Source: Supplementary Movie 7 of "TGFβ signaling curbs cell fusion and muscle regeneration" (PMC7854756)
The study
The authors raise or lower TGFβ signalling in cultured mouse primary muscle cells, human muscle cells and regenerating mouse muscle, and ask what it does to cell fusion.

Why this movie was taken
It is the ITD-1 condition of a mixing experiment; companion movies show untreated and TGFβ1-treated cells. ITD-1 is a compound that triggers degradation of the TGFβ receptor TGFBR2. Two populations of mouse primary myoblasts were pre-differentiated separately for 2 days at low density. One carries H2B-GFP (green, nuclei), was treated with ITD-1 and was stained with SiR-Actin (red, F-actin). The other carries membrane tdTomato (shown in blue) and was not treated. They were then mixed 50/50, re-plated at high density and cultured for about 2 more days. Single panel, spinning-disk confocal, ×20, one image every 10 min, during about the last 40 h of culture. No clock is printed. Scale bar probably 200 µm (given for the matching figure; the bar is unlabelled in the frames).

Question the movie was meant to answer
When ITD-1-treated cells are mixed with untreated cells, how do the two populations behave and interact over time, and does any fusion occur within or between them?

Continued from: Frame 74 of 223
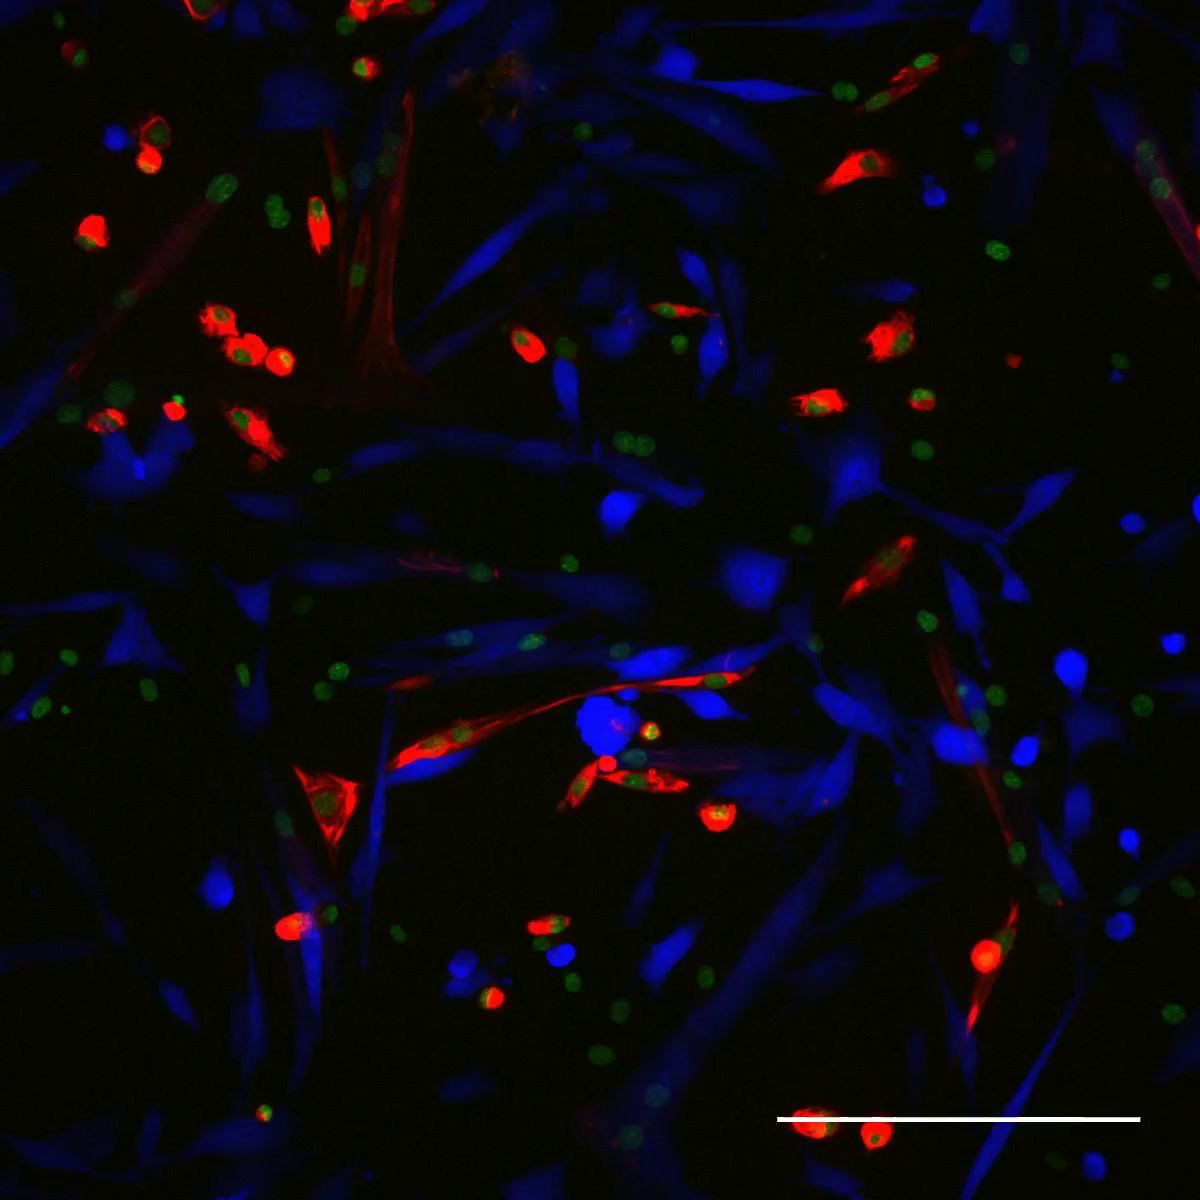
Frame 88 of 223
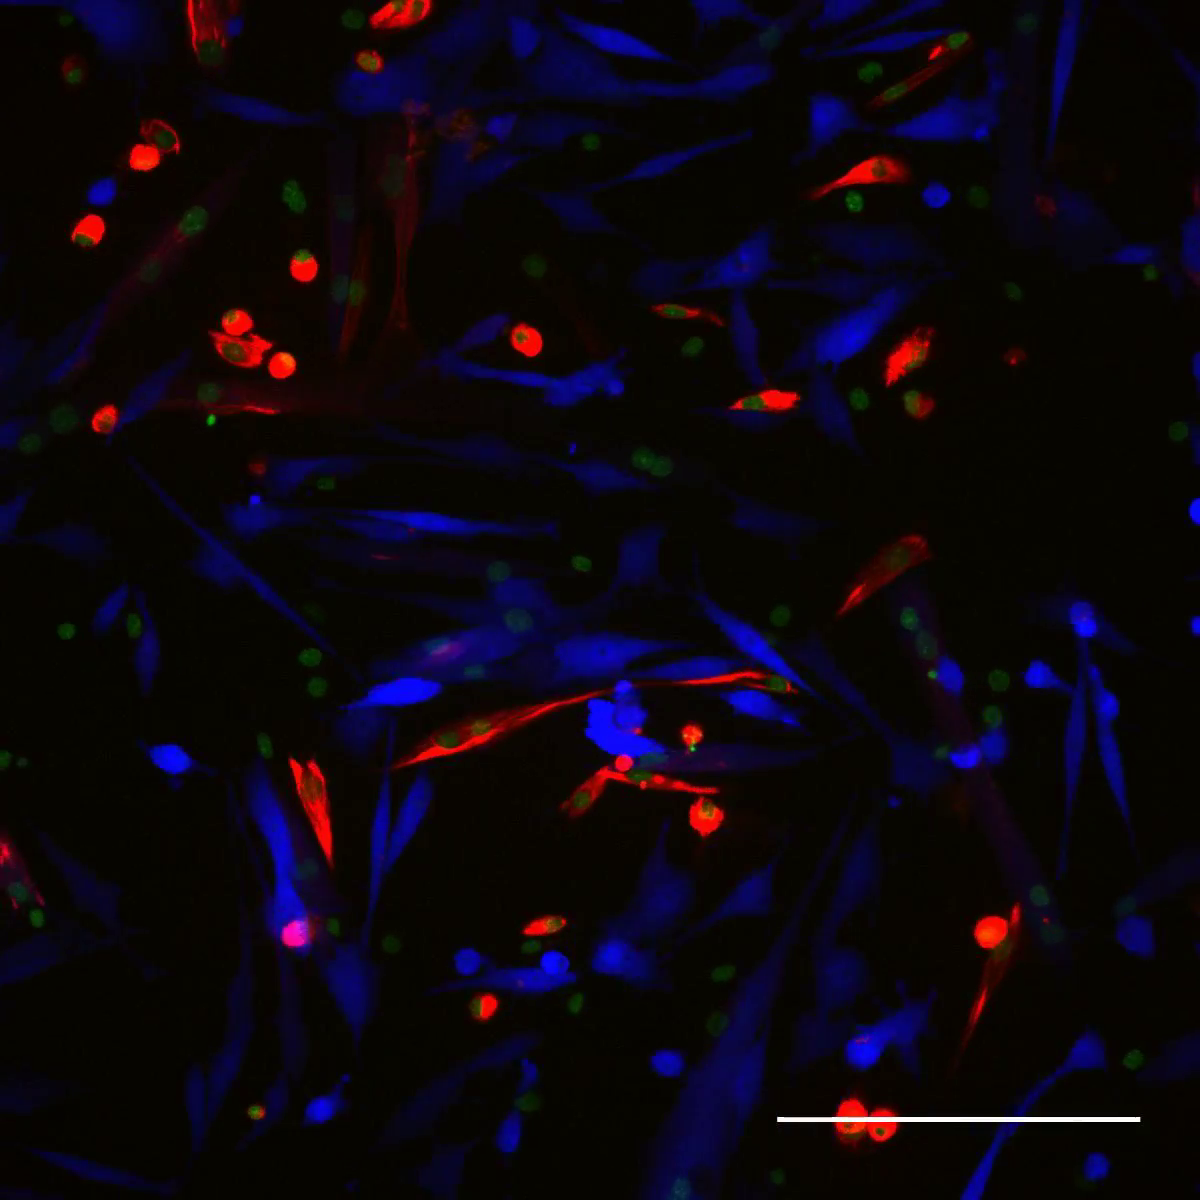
Two multinucleated cells are probably merging at right. The long, thin, actin-stained treated cell has lain beside a fainter tube that already carries tdTomato and GFP nuclei. Within the first hour, one GFP nucleus runs about 50 µm up to the upper end and settles against the nucleus there. Over the next hour the two bodies become one broad tube, with faint tdTomato along nearly its whole length and most of its SiR-Actin signal lost, and GFP nuclei paired near both ends. Mixing of membrane and cytoplasm would explain all of this, though one cell spreading over the other could mimic part of it. Brighter tdTomato spindles lying against the tube stay distinct, so contact alone is still not enough.

In the upper left, a compact treated cell flattens against a large, weakly stained cell until only a thin actin strand remains. This suggests treated-treated fusion, but spreading beneath its neighbour could look similar.

Lower down, a rounded treated cell on a tdTomato spindle becomes double-labelled within about an hour but stays spherical, so overlap or engulfment remains plausible. The bulge on the lower-right treated spindle still persists without merging.

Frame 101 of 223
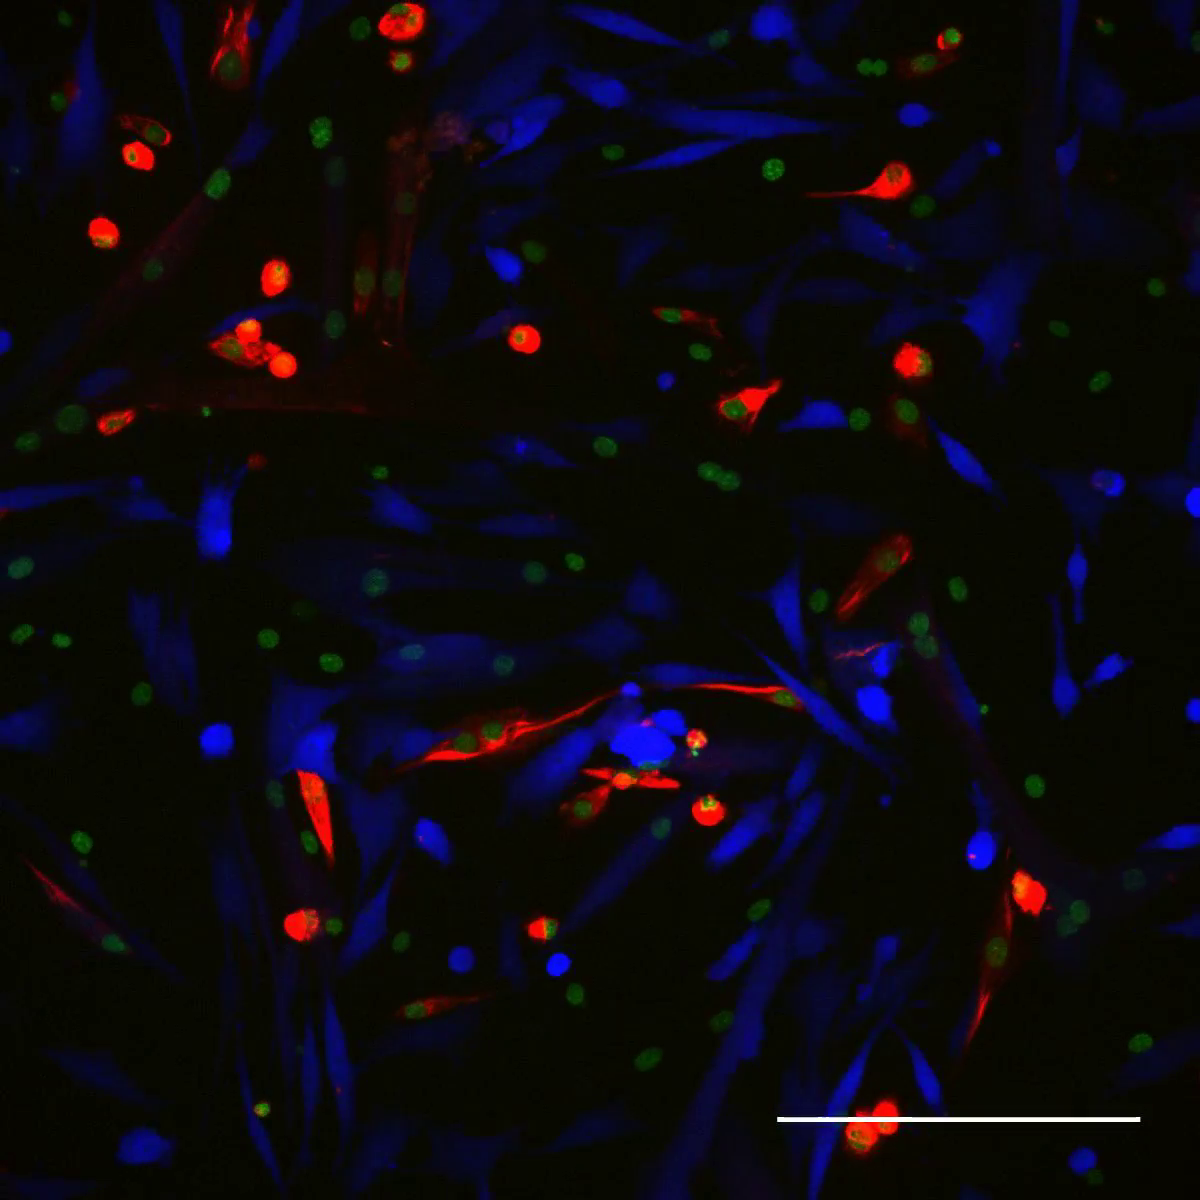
Both treated-treated and shared syncytia are now probably present, with nuclei running along them. In the upper left, the nucleus of the compact treated cell that flattened into its large, weakly stained neighbour travels some 220 µm along that body in under two hours, at times above 5 µm per minute. Such a long run strongly favours one shared treated cytoplasm over a cell hidden beneath another. At right, the tube's lower end joins a neighbouring faint tdTomato tube that has its own GFP nucleus; the gap closes within about 40 minutes and leaves a Y-shaped body, probably a myotube-myotube fusion. Above the long central treated cell, one GFP nucleus travels about 80 µm along the axis of a faint tdTomato cell while another barely moves. Microtubule motors move nuclei this way in other muscle cells (PMC4270490).

Other contacts prove temporary. The double-labelled round cell was overlap: it lost tdTomato within about 20 minutes as the untreated spindle moved away. The lower-right bulge crawled off its treated spindle after hours of contact. The central actin cable now shows a gap, with GFP nuclei on both sides, favouring treated cells joined end to end over one syncytium.

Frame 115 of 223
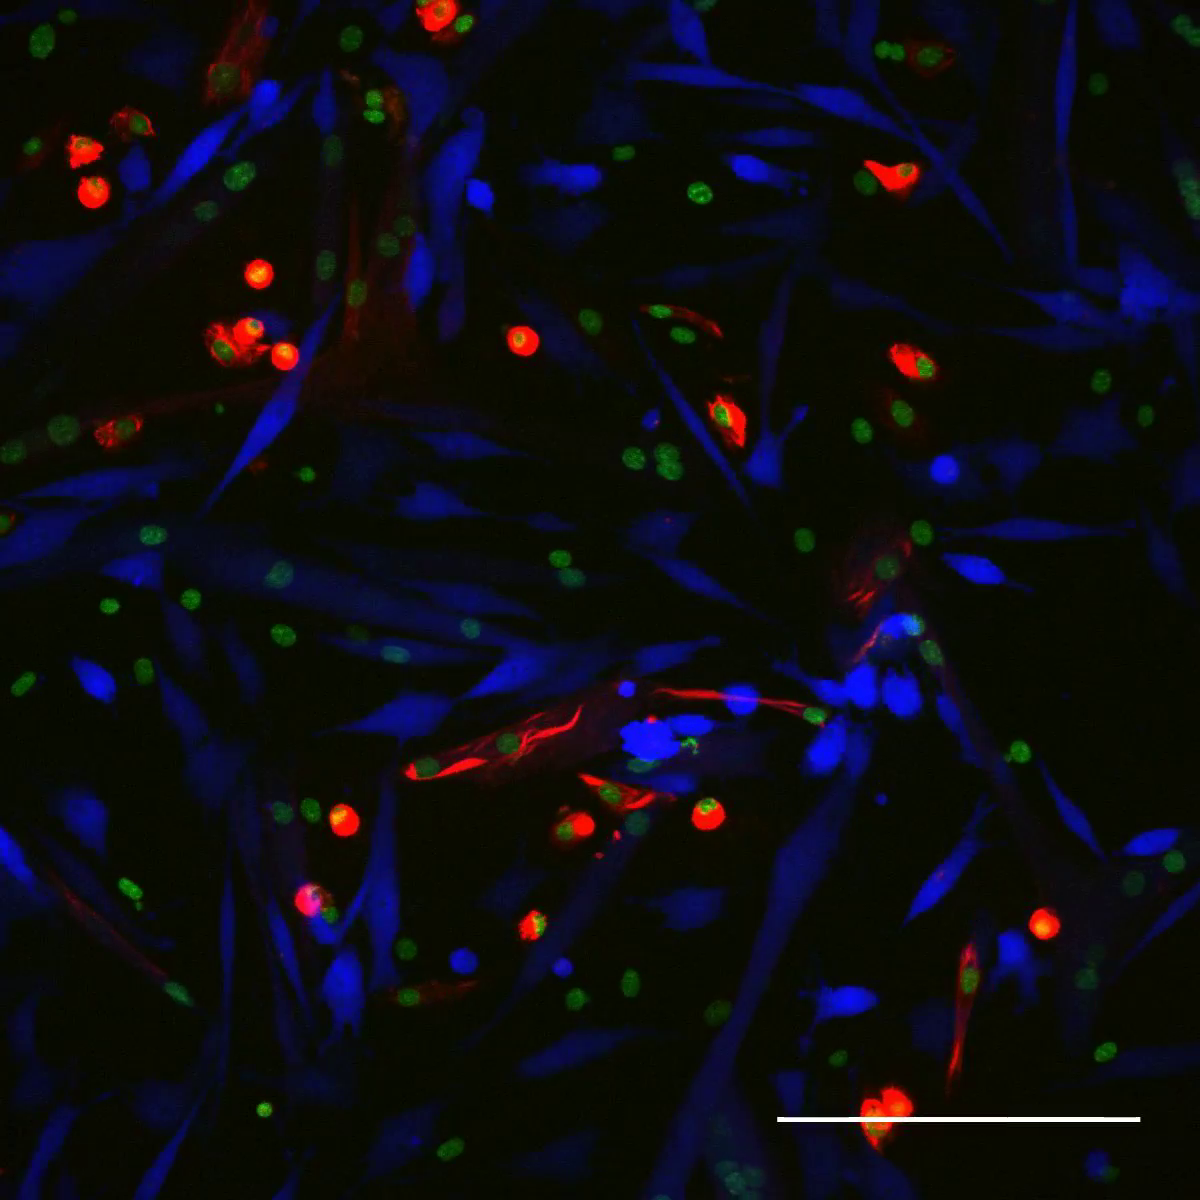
Treated cells are probably separating into growing myotubes and cells that stay single or die, with more GFP nuclei inside tdTomato tubes. At the lower edge, a faint tdTomato tube extends into view beside a brighter tdTomato spindle, with a tight cluster of at least five GFP nuclei inside its end. Several treated nuclei grouped within one tdTomato outline are better explained by mixed fusion than by chance overlap.

The gap in the central cable has widened, supporting separate treated cells. The left-hand one spreads, frays its actin into wavy bundles, and its two nuclei move from about 15 to 45 µm apart within one actin-bounded body, so it is probably a small treated-treated syncytium.

Other contacts stay unresolved. Several tdTomato cells round up around the right tube's upper end, but remain distinct. A rounded treated cell in the lower left gains tdTomato late, which may be overlap again. Beside the tdTomato cluster, another treated cell loses its actin while its GFP breaks into fragments, suggesting death.

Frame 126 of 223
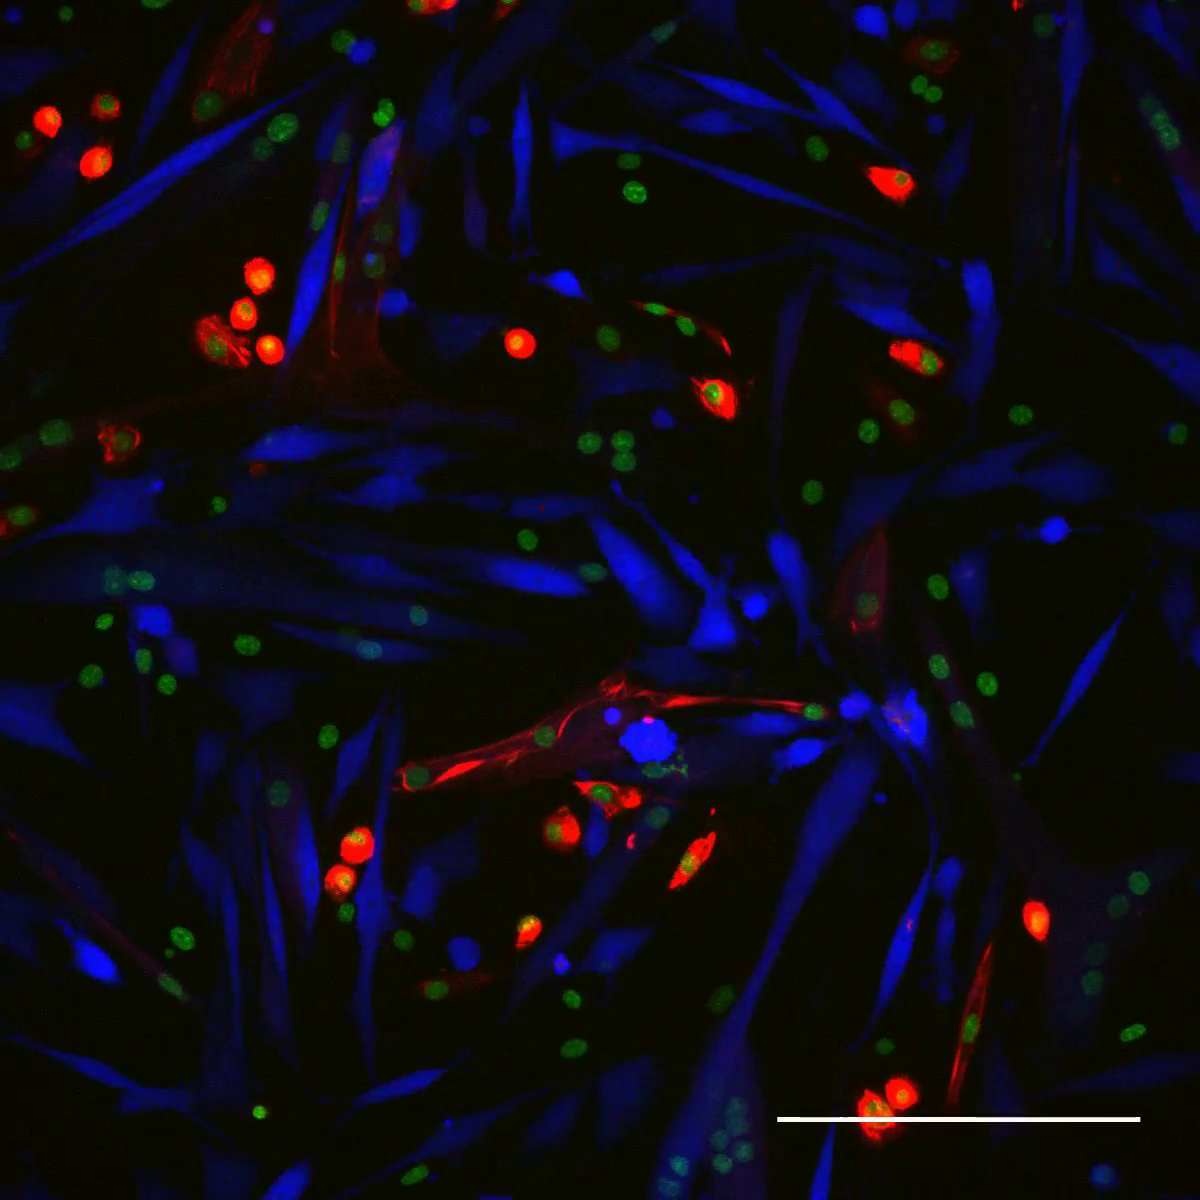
Shared myotubes are now probably redistributing their nuclei. In the faint tdTomato tube at the lower edge, the tight cluster of GFP nuclei has loosened; about six are now separate, the leading ones some 25–30 µm further up, and all still lie within its outline. The brighter tdTomato spindle beside it holds two more. Clusters often spread this way after fusion in other myotubes, so this strengthens the case for treated-untreated fusion in both bodies.

The gap in the central actin cable has closed: the left body advances and its edge bundle joins the right-hand cable at a peak, making one continuous border past three GFP nuclei. This weakens my reading of separate treated cells. One syncytium that re-bundled its actin, renewed adhesion or new fusion all fit.

The lower-left rounded treated cell loses its tdTomato late in the interval, so that was overlap. Most tdTomato cells around the right tube disperse; one remaining there contains SiR-Actin specks, possibly engulfed or transferred material. A rounded treated cell below the centre elongates and crawls away, still unfused but viable.

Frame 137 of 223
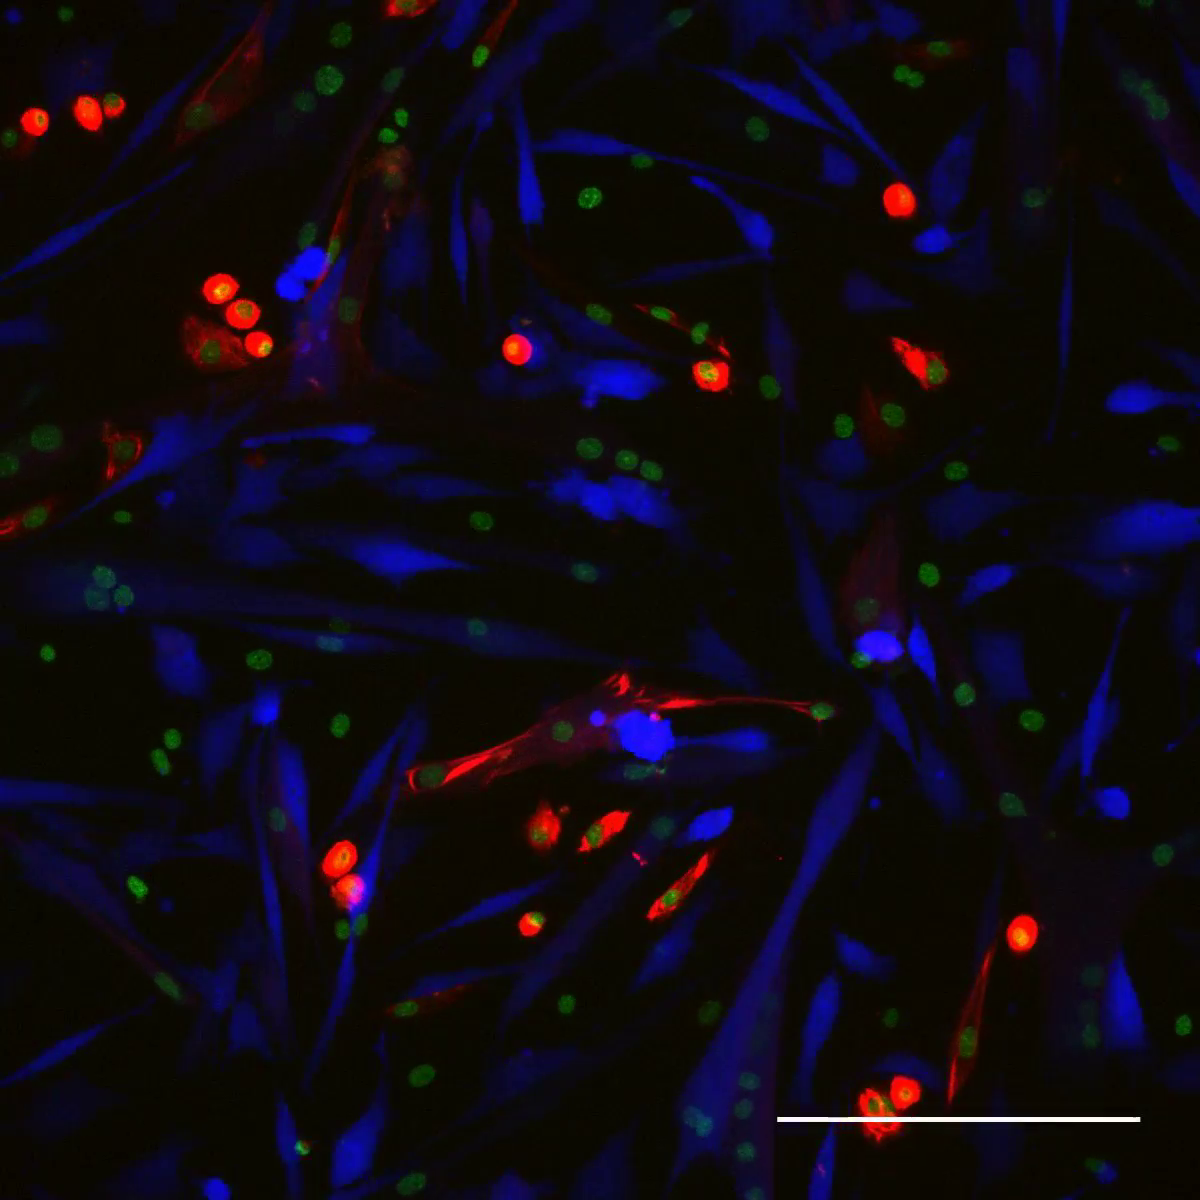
The broad tdTomato tube on the left is probably taking in a new treated cell. A GFP nucleus with little SiR-Actin, which had been moving beside small tdTomato cells just below the tube, climbs 35–40 µm, crosses the tube's edge within about half an hour with a tdTomato bleb attached, and settles against two GFP nuclei already inside. The small tdTomato cells stay outside. Entry and capture fit fusion of a single treated cell with an existing shared myotube, though a cell lying on top is not excluded. Further forward in the same tube, another GFP nucleus travels about 30 µm along the axis. In the faint lower-edge tube, the loosened cluster draws out toward a file along one side.

A new candidate lies in the upper left. The triangular, actin-stained treated cell gains diffuse and punctate tdTomato, while a neighbouring spindle retracts into spheres. Membrane transfer, overlap or fusion all fit.

Elsewhere, untreated cells migrate without merging: one crosses from near the central cable to the bright treated cell above, over 100 µm away, and that cell rounds up but stays distinct. The tdTomato cluster at the right tube's upper end breaks up. The rejoined central cable holds, favouring a lasting connection but not proving a syncytium.

